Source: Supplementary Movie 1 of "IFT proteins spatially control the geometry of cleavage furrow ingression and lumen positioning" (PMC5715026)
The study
The authors ask whether intraflagellar transport (IFT) proteins, best known for building cilia, also have a role in dividing cells. They deplete IFT proteins, including IFT88, mainly in cultured kidney cells, and follow cell division by fixed and live imaging.

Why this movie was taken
It is the live-imaging comparison of microtubules in control and IFT88-depleted cells going through mitosis. The cells are LLC-PK1 (pig kidney epithelial line) stably expressing GFP-α-tubulin, shown in greyscale, so bright signal is microtubules and dimmer signal includes unassembled tubulin. Chromosomes and membranes are not labelled. Two panels side by side: left, control siRNA ("si CT"); right, IFT88 siRNA ("si IFT88"). Neighbouring cells are also visible. Spinning disk confocal time-lapse, started about 30 h after siRNA transfection. The number at top left of each panel is time in minutes, from 0 to 18; with 10 frames this suggests about 2 min per frame. No scale bar is visible in the frames supplied.

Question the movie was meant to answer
Does IFT88 depletion change the arrangement of microtubules as the cell divides, and if so, when and where?

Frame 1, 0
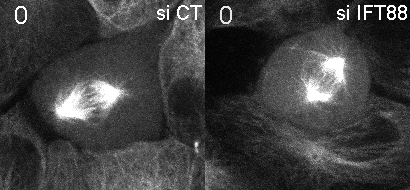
Both cells have dismantled their interphase microtubule array and rebuilt tubulin into a bipolar spindle, so each enters the movie in mitosis, probably at metaphase or close to anaphase onset. Neighbouring cells still carry the long cytoplasmic filaments of interphase, while the dividing cells show mostly diffuse GFP-α-tubulin, largely unassembled subunits, around two intense half-spindles.

In a mitotic spindle, kinetochore fibres attach chromosomes to the poles, astral microtubules reach toward the cortex, and interpolar microtubules overlap at the equator. After the sister chromatids separate, those overlaps are normally bundled into a central spindle by factors such as PRC1 and kinesins, which helps to position the cleavage furrow. The experiment asks whether IFT88, a ciliary transport protein, is needed for any of these arrangements.

The control cell has a long, tapered spindle, with thin fibres crossing the dimmer equator where the unlabelled chromosomes presumably lie. The IFT88-depleted cell has also built two poles, so depletion has not prevented bipolarity here. Its spindle looks shorter, its poles are broader and a few microtubules bow outside the main body, while the cell is rounder. These differences could reflect a slightly earlier stage, spindle tilt or cell-to-cell variation as easily as loss of IFT88.

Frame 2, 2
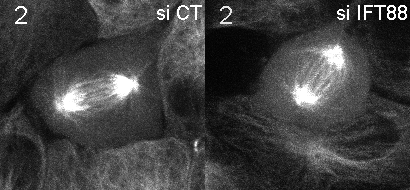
Both cells have entered anaphase. Each spindle has lengthened, by roughly a fifth in the control and nearer a third in the shorter IFT88-depleted spindle. The intense half-spindles have drawn in towards the poles, leaving thin fibres running between them. Kinetochore fibres shortening as they carry the unlabelled chromatids poleward (anaphase A) would explain the retreat, while the poles move apart by anaphase B. In other animal cells, APC/C triggers this step by destroying securin and cyclin B; microtubule sliding at the overlaps and dynein pulling at the cortex then separate the poles.

The remaining fibres are probably interpolar microtubules, the raw material of the central spindle. The depleted cell has them too, fairly straight and parallel, so IFT88 loss has not blocked anaphase onset or early elongation here. Neither cell shows a dense equatorial band or a furrow yet, so midzone bundling remains untested. Because the two sequences may have been aligned at anaphase, their matched timing says little about mitotic delay.

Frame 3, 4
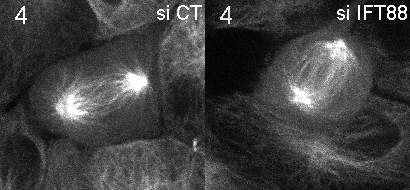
Both cells continue anaphase B: the poles move further apart by a similar proportion, between a tenth and a fifth, so depletion has not stopped elongation here. The intense tubulin at the poles has thinned, most clearly in the depleted cell, which fits kinetochore fibres disassembling once they have drawn the unlabelled chromatids in.

The control cell is now extending asters: fine microtubules fan from its poles into the cytoplasm, especially at the pole further from the cortex. In other animal cells, falling Cdk1 activity stabilises microtubules and lets asters grow, helping to confine furrow signals to the equator. Asters are harder to see in the depleted cell, but its smaller, rounder body and focal plane could explain that.

Interpolar microtubules persist in both cells, loosely curved in the control and bowed into a barrel in the depleted cell, where one bundle on the side facing the neighbour is already the strongest. Neither cell has gathered them into a compact midzone or begun to furrow, so this difference cannot yet be called a central spindle defect.

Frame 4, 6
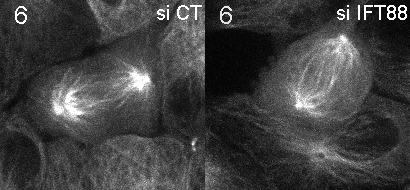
Both spindles are still in anaphase B, and elongation is now faster in the IFT88-depleted cell: its poles separate by roughly another sixth, against under a tenth in the control. Its upper pole ends up close to the cortex, so sliding or cortical pulling evidently works without normal IFT88 levels, though some of the change could be spindle tilt.

The depleted cell has lost most of its broad polar tubulin, leaving small foci, probably centrosomes. This fits near-complete disassembly of the kinetochore fibres. Microtubules curve sideways from the lower focus around a dim region, perhaps the unlabelled chromatids. The control keeps dense, splayed arrays at both poles, with a similar dim gap at one. At this step the depleted cell is ahead of the control, unless early aster growth is masking the same loss there.

Interpolar microtubules in the depleted cell now stand out as several separate, bowed bundles; in the control they are thinner and loosely grouped. Sparse asters and spread bundles could hint at altered organisation, but neither cell has a compact midzone or clear furrow, so the central spindle comparison remains open. The depleted cell's free edge carries its first small bumps, probably blebs, where the cortex briefly gives way to internal pressure.

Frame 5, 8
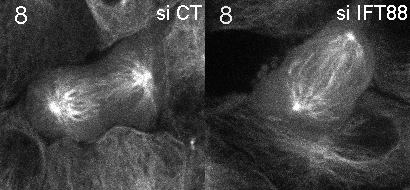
The control cell is starting cytokinesis: its body narrows by about a fifth between the poles, with shallow indentations on both sides and the neighbour below bulging into one. In other animal cells, centralspindlin and Ect2 activate RhoA at the equator, and actomyosin then contracts; that pathway is not labelled here. Its poles are still separating, by a little under a tenth, so elongation overlaps early furrowing. Tubulin at the poles is less compact, and microtubules splay from each toward the equator, probably regrowing around or past the chromatids. They have not yet formed a tight midzone band.

The IFT88-depleted cell elongates by slightly more than a tenth, yet its spindle is still about a tenth shorter than the control's. Slightly more tubulin fills its interzone, so polymer is not lacking, but the microtubules stay spread in a broad barrel and the cell has no clear furrow. This could be early trouble focusing the central spindle, or just a lag of a few minutes. The bumps on its free side are now distinct rounded blebs, so the cortex there is active.

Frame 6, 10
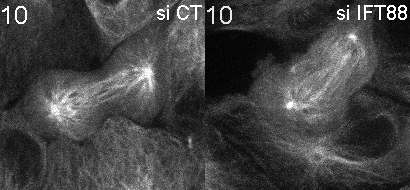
The control cell is now drawing its interpolar microtubules together as the furrow deepens. Its waist has narrowed by roughly a quarter, and the splayed fibres of the last frame have become a slim set of nearly parallel bundles running between the poles. Crosslinking by PRC1 and kinesins probably contributes, as in other animal cells, while the contracting cortex pushes the bundles together. No distinct midbody is present yet.

The IFT88-depleted cell gathers its microtubules unevenly: the bundle that has been strongest since clock 4, on the side facing the neighbour, now runs almost from pole to pole, while fainter fibres remain spread across the barrel. Its midregion has narrowed by about a fifth, with only a shallow dent facing the neighbour, so furrowing is just beginning. A larger blebbing protrusion bulges from the free side near one pole, suggesting cortical tension that is not yet focused at the equator.

Anaphase B is slowing in both: the control's poles barely move and the depleted cell's separate by about a twentieth, leaving its spindle about a tenth shorter. Shorter spindle, shallower furrow and wider midzone together fit a cell a few minutes behind. A simple lag does not explain everything, because the depleted cell cleared its dense polar tubulin by clock 6, a stage the control reaches only now.

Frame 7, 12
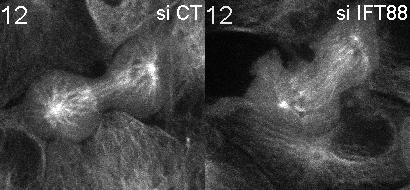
Both cells are now in cytokinesis. The control's waist narrows by roughly another third, and its interpolar microtubules are gathered into one narrow band through the neck, as expected when crosslinking and a closing actomyosin ring act together. The band is denser on either side of the neck than within it. Microtubules radiate densely from the pole in one daughter and spread around the pole in the other, so the arrays there are growing as the midzone tightens. A distinct midbody is not yet visible.

The IFT88-depleted cell now has a clear furrow, cutting in from its free side and opposite, beside the neighbour, about 4 min after the control reached this stage. Depletion has therefore not blocked furrowing here. Its interzone microtubules still form a broad, faint band that fills most of the neck, and the long bundle seen before has dispersed or left focus. Short tubulin patches flank dim gaps near the lower pole, perhaps around chromatids. The larger lobe there could be cytoplasm pushed poleward by cortical contraction.

The control's poles have stopped separating, whereas the depleted cell's move apart by another twentieth or so. Its midzone is somewhat broader than the control's was at a similar waist width (clock 10), which leaves room for poorer bundling, but continued elongation and late furrowing also fit a lag.

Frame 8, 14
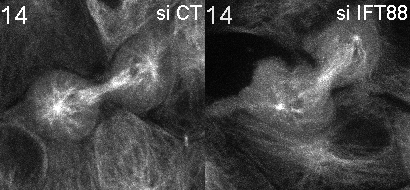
The IFT88-depleted cell has now gathered its interzone microtubules: as the furrow cuts in from both sides and the neck narrows by roughly a third, the broad, faint band becomes one dense bundle through it, about as wide as the control's was at a similar neck width 2 min ago. The cell can therefore compact its midzone. Bundling and furrowing tighten together here, so the closing ring may be squeezing microtubules that crosslinkers had held only loosely. Its poles also separate by another twentieth and finally match the control's spacing, which favours a lag in elongation and compaction over a lasting midzone failure.

The control cell pinches to a thinner neck, its bundle growing denser and fanning into both daughters, while its poles hold their distance. No distinct midbody is visible in either cell.

The clearer difference is now at the poles. The control keeps dense radial asters, whereas the depleted cell has small foci with few astral fibres, so weak aster regrowth is possible, though focal plane could contribute. Its lower daughter remains lobed, suggesting an unevenly contracting cortex.

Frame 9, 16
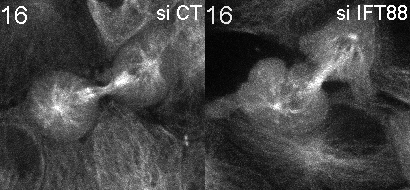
The control cell keeps closing its furrow to a very thin neck, squeezing the bundle into an hourglass: a fine, dimmer thread of microtubules passes through the neck and widens into a dense segment in each daughter. Those paired segments have flanked the neck since clock 12, and the dimmer stretch between them spans about a quarter of the distance between the poles. It is therefore better read as the thinned middle of the central spindle than as a newly assembled midbody. Its polar foci are fading while fine microtubules spread through both daughters, an early step toward interphase arrays.

The IFT88-depleted cell has made its bundle longer, brighter and straighter, but it runs as one thick, continuous rod through a wider neck, without the control's hourglass. This fits a cell a few minutes behind, or poor midzone focusing; the frames do not separate them. In its lower daughter, a small focus persists with an arc of microtubules around a dim region, probably chromatids, and few astral fibres. The free cortex there has rounded into two lobes split by a cleft, so contractility remains uneven. Pole separation has essentially stopped in both cells.

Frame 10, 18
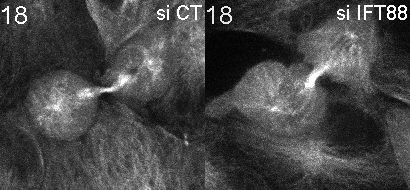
Both cells are compacting the intercellular bridge while dismantling microtubules elsewhere. The IFT88-depleted cell changes most: its furrow deepens on the side facing the neighbour, and the long rod becomes a shorter, brighter, slightly bent bundle ending abruptly in the lower daughter. Its outer microtubules probably depolymerise while the crosslinked core is squeezed together. The arc around the dim region fades and the free-side lobe broadens as its cleft shallows, so the cortex may be relaxing.

The control keeps a thinner bridge, and the fine thread through its neck brightens between the two dense segments as the ring packs the microtubules more tightly. Its radial asters fade into diffuse signal, although focus may contribute.

Neither cell shows a definite midbody, and abscission lies beyond the movie. In this pair, IFT88 depletion permits elongation, furrowing and eventual bundling. Elongation, furrowing and midzone compaction all ran some 2–4 min late, whereas polar tubulin was lost early and asters stayed sparse, so one uniform delay does not fit everything. A role in organising spindle microtubules is plausible, but one pair cannot exclude cell-to-cell variation.

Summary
Each cell uses one tubulin pool to build a spindle, separate its chromosomes and then form an intercellular bridge. Both start with bipolar spindles (clock 0). By clock 2 they are in anaphase: polar tubulin shrinks, consistent with kinetochore fibres shortening, while the poles separate. The control's elongation has all but stopped by clock 10; the IFT88-depleted cell's continues to clock 14.

The control cell extends asters from clock 4, indents clearly from clock 8, draws its interpolar microtubules into near-parallel bundles by clock 10 and into one narrow band by clock 12. The depleted cell loses its dense polar tubulin by clock 6, about 4 min before the control, leaving small foci with sparse asters. Its interpolar microtubules stay spread in a barrel through clocks 8–12, and its free edge blebs from clock 6. It narrows at clock 10, has a clear furrow at clock 12, and compacts its midzone at clock 14.

By clock 18 both cells have a dense bridge bundle: an hourglass with a fine central thread in the control, a thicker rod in the depleted cell. Crosslinkers and actomyosin probably gather the bundle together, but neither is labelled. No definite midbody or abscission is seen.

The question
Partly. In this pair, IFT88 depletion goes with altered microtubule arrangement mainly in mid-to-late anaphase, between the poles and around them. At clocks 8–12 the control gathers its interpolar microtubules while the depleted cell keeps a broad, uneven barrel. Its spindle is also about a tenth shorter at clock 10 and its waist 2–4 min behind. Compared at similar neck width, its midzone is somewhat broader at first (clock 12, against the control at clock 10) but no wider once compact (clock 14, against clock 12). The midzone change therefore looks like delayed or less orderly compaction rather than absence. A uniform lag is not enough, because polar tubulin falls early and asters stay sparse, most clearly at clocks 10–14. In the study's other movies, a second depleted LLC-PK1 cell also gathers its midzone late, under a one-sided furrow, and a depleted HeLa cell first scatters MKLP2 where its control forms a tight equatorial row. These make a real midzone effect more likely than this pair alone. Different surroundings, possible tilt and a single focal plane still limit the comparison, and the movie cannot show direct IFT88 action.

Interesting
1. The depleted cell's spindle starts about a quarter shorter and matches the control's length only at clock 14, after the control has stopped. Elongation might continue to a length set by cell size or microtubule overlap. Confidence is low, because early tilt could shorten it and the panels may differ in scale. Three-dimensional pole tracking in many cells would test this.

2. The depleted cell blebs from clock 6 and carries a large lobe from clock 12, mainly on its free side near the lower pole. Blebs near the poles are normal in anaphase, and in HeLa cells astral microtubules promote them (PMC8065111), so sparse asters do not simply predict more blebbing. Poorly focused equatorial signals could leave contractility elsewhere, or the free edge alone could permit it. Image RhoA activity and myosin II in cells with matched contacts, with siRNA-resistant IFT88 rescue.

3. The depleted cell's poles keep small tubulin foci with few astral fibres, while the control's asters spread. Earlier work links IFT88 and dynein to moving microtubule clusters to the poles and building robust asters at mitotic entry (PMC6635507), so weaker nucleation or delivery could carry into anaphase. Confidence is moderate for the difference and low for the mechanism. EB1 comet counts, γ-tubulin staining and full z-stacks would separate reduced growth from focus.

